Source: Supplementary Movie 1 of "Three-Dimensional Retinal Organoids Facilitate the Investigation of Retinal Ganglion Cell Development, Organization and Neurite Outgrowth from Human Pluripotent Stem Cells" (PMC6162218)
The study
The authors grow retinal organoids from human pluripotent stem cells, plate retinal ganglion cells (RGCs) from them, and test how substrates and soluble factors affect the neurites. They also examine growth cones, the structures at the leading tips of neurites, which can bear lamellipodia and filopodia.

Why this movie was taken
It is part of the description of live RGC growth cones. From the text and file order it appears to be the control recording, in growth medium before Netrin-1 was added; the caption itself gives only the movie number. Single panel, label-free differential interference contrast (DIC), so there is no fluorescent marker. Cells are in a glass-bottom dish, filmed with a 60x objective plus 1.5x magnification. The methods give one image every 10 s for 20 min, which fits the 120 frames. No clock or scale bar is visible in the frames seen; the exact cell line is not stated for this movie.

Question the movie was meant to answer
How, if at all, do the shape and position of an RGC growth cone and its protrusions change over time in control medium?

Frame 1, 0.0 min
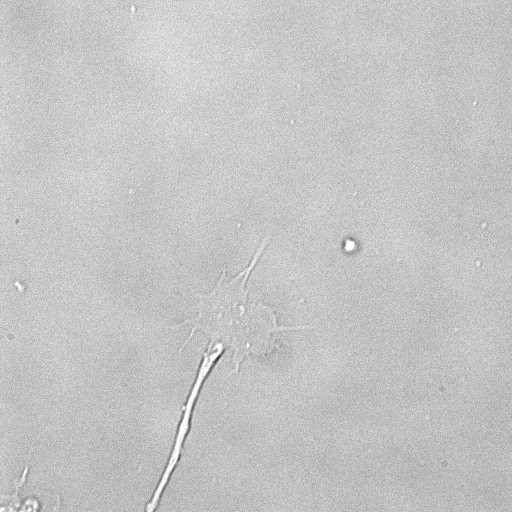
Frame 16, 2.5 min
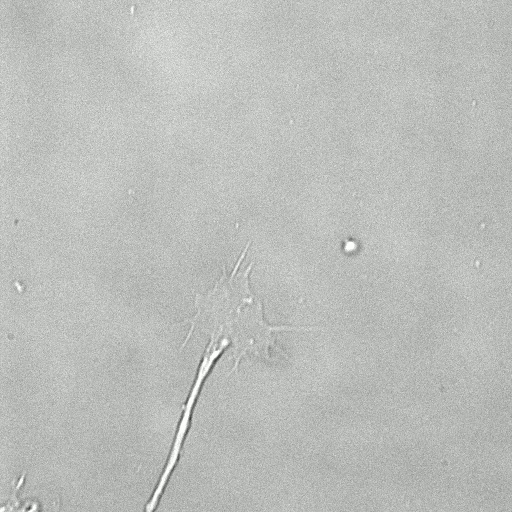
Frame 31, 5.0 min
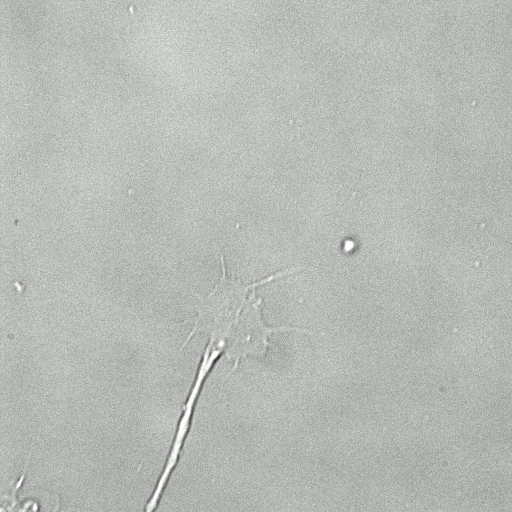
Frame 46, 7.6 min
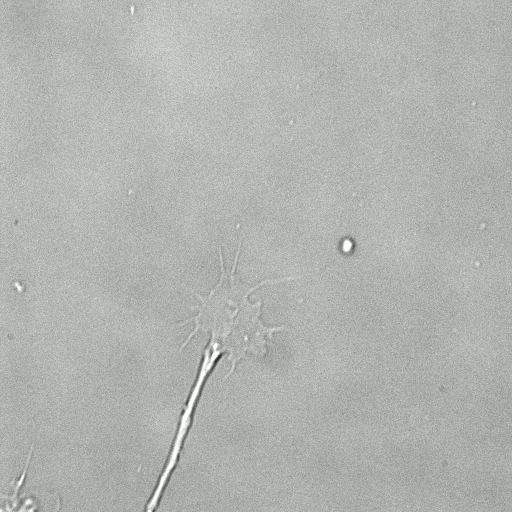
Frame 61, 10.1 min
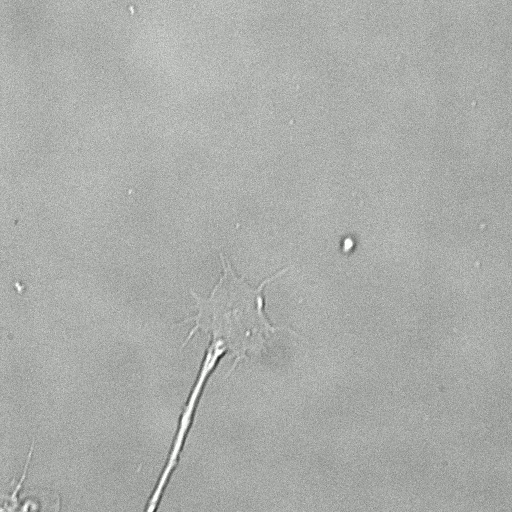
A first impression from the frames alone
One long-lived granule creeps forward in apparent steps while the growth cone does not advance. The notes describe no net advance, but one compact granule appears trackable through the whole movie. It starts about level with the end of the neck and finishes clearly ahead of it. The total shift is roughly a fifth to a quarter of the cone's width, while the small substrate particle beside the cone keeps its position, so stage drift does not explain it. The sampled frames suggest plateaus (about 7-9.6, 10.1-16.5 and 17-20 min) with quick shifts near 10 and 17 min. Free material in the peripheral actin network would be expected to move rearward, so slow forward movement suggests attachment to microtubules or to an advancing central domain, or forward drag of the rear lamella. The central domain may be engorging before any outline advance, so 'paused' may describe only the edge.

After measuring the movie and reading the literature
A granule drifts inward in a paused growth cone
In one nerve growth cone that stays in place for 20 minutes, one bright granule near the rear edge creeps about 5 micrometres forward, perhaps because material is gathering toward the cone's centre, though the film cannot show the cause.

The cause of this movement cannot be tested in label-free DIC, and the sample is one granule in one cone. The movement itself is real.

A refractile granule on the right flank of the neck is followed through frames 1-119 without replacement. It moves 18 px forward after correction, 15.5 px between first and last ten frames, while ten substrate specks shift about 1 px or less the other way. At an estimated 0.24-0.29 um per pixel that is 4-5 um in 20 min. The lamella front above it does not advance. The neck tip creeps 4-7 px, less than the granule.

Quick moves near 10 and 17 min exist, and another in the first 90 s was missed. Yet shuffling the granule's own increments gives traces that look as stepped (P=0.44), so stepping is not shown.

The first reader argued that freely carried material should move rearward, so forward movement points to microtubules or an advancing core. This cone is spread nearly all round and the granule starts near its rear edge, where inward flow would itself point forward. I tested this by linking all spots away from the neck. Of 32 tracks, 13 went inward, 3 outward and 16 neither. Behind the centre 7 of 13 went forward and 1 rearward; ahead of it 4 of 11 went rearward and 1 forward. Planted spots were scored correctly. The bias is weak: half the tracks stay put, and stricter detection gives 7 inward, 4 outward and 9 flat (P=0.55), and another centre gives P=0.14. The granule's direction also fits along-axon movement about as well. I therefore hold convergence as likeliest at 45%, not as established.

Simple drag by the rear margin is unlikely, since margin and rear spike moved 0-1 px during both late quick moves. That also leaves room for irregular movement of one vesicle. Slow engorgement stays possible: the rate matches published bulk flow, the neck creeps forward and central contrast rises, although central spot counts do not rise steadily and counts elsewhere also rise.

The source paper does not mention granules or internal flow; Fig 6e shows small control advance. Movie 2 cannot test the finding. Opposing flows and inner rearrangement in pausing cones are published, so what is new is only one more unlabelled example. A decisive test would follow lysosomes with microtubule and actin labels in several paused cones: convergence predicts direction set by position, core advance predicts forward movement throughout the centre.

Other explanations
Slow bulk forward movement of central domain or microtubules (engorgement), ~25%. For: ~15 um/h is like published bulk flow of 13-18 um/h; neck tip rose 4-7 px; contrast in the centre rose 2.1 to 4.8. Against: ahead of the centre 4 of 11 tracks moved rearward and 1 forward; central spot counts did not rise steadily (4.6, 5.8, 7.2, 7.0, 5.4, 6.0) and left-lamella and background counts also rose late. Needed test: microtubule label; cannot be run.
Irregular motor or confined movement of one vesicle, ~20%. For: the f56-62 and f99-105 moves were not shared by rear spike, rear margin or substrate (0-1 px), neck tip 2 px; an irregular walk fits the trace. Against: net drift is persistent, about 2.2 SD.
Rigid drag by the rear margin, ~8%. For: the rear edge rose about 10 px over the late film in kymographs. Against: it rose smoothly, and matched 0-1 px in both quick moves. The automated edge tracker gave negative correlations (-0.28 to -0.59) but it jumped to folds in mid frames, so it is not a valid test either way.
Drift or identity swap, ~2%: excluded by checks.

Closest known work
Nearest, PMC5544698 (opened): in chick growth cones DIC refractile structures of the periphery move rearward while docked mitochondria and microtubules along the axon move forward at 13-18 um/h. Same: slow forward and rearward movement in one neuron tip. Differs: elongating neurites, labelled structures, many cells. What is left here: one unlabelled granule on the rear flank of one non-advancing human RGC cone.
PMC11524947 (opened): flows meeting at a convergence zone in the growth cone, model and kymographs.
PMC4624864 (opened): traction stress at the cone sides directed inward toward the neck; no organelles.
PMC4870373 (opened): central domain sways and splits in large pausing Aplysia cones, so inner change during an edge pause is known.
PMC3823856 (opened): C-domain mitochondria move forward during elongation in Drosophila.
PMC6751374 (opened): mitochondria in advancing and pausing zebrafish retinal growth cones.

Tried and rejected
Stage drift; granule replacement; hand-placed references hopped in noise and were replaced; discrete steps (not distinguished from shuffled increments); segmentation of f1-10 lost the left half and is unused; first linker allowed hops and was replaced by a stricter one with planted controls; rear-edge tracker jumped to folds and first neck-tip tracker jumped between bright ends, neck redone; block matching over f71-98 gave forward shifts of 5-7 px at the left edge, rear spike and centre but with correlations of only 0.52-0.73 and the granule at 0, so not interpreted; spot counts for engorgement equivocal; Movie 2 unusable. My first statement that the neck tip did not move forward was wrong and is corrected.

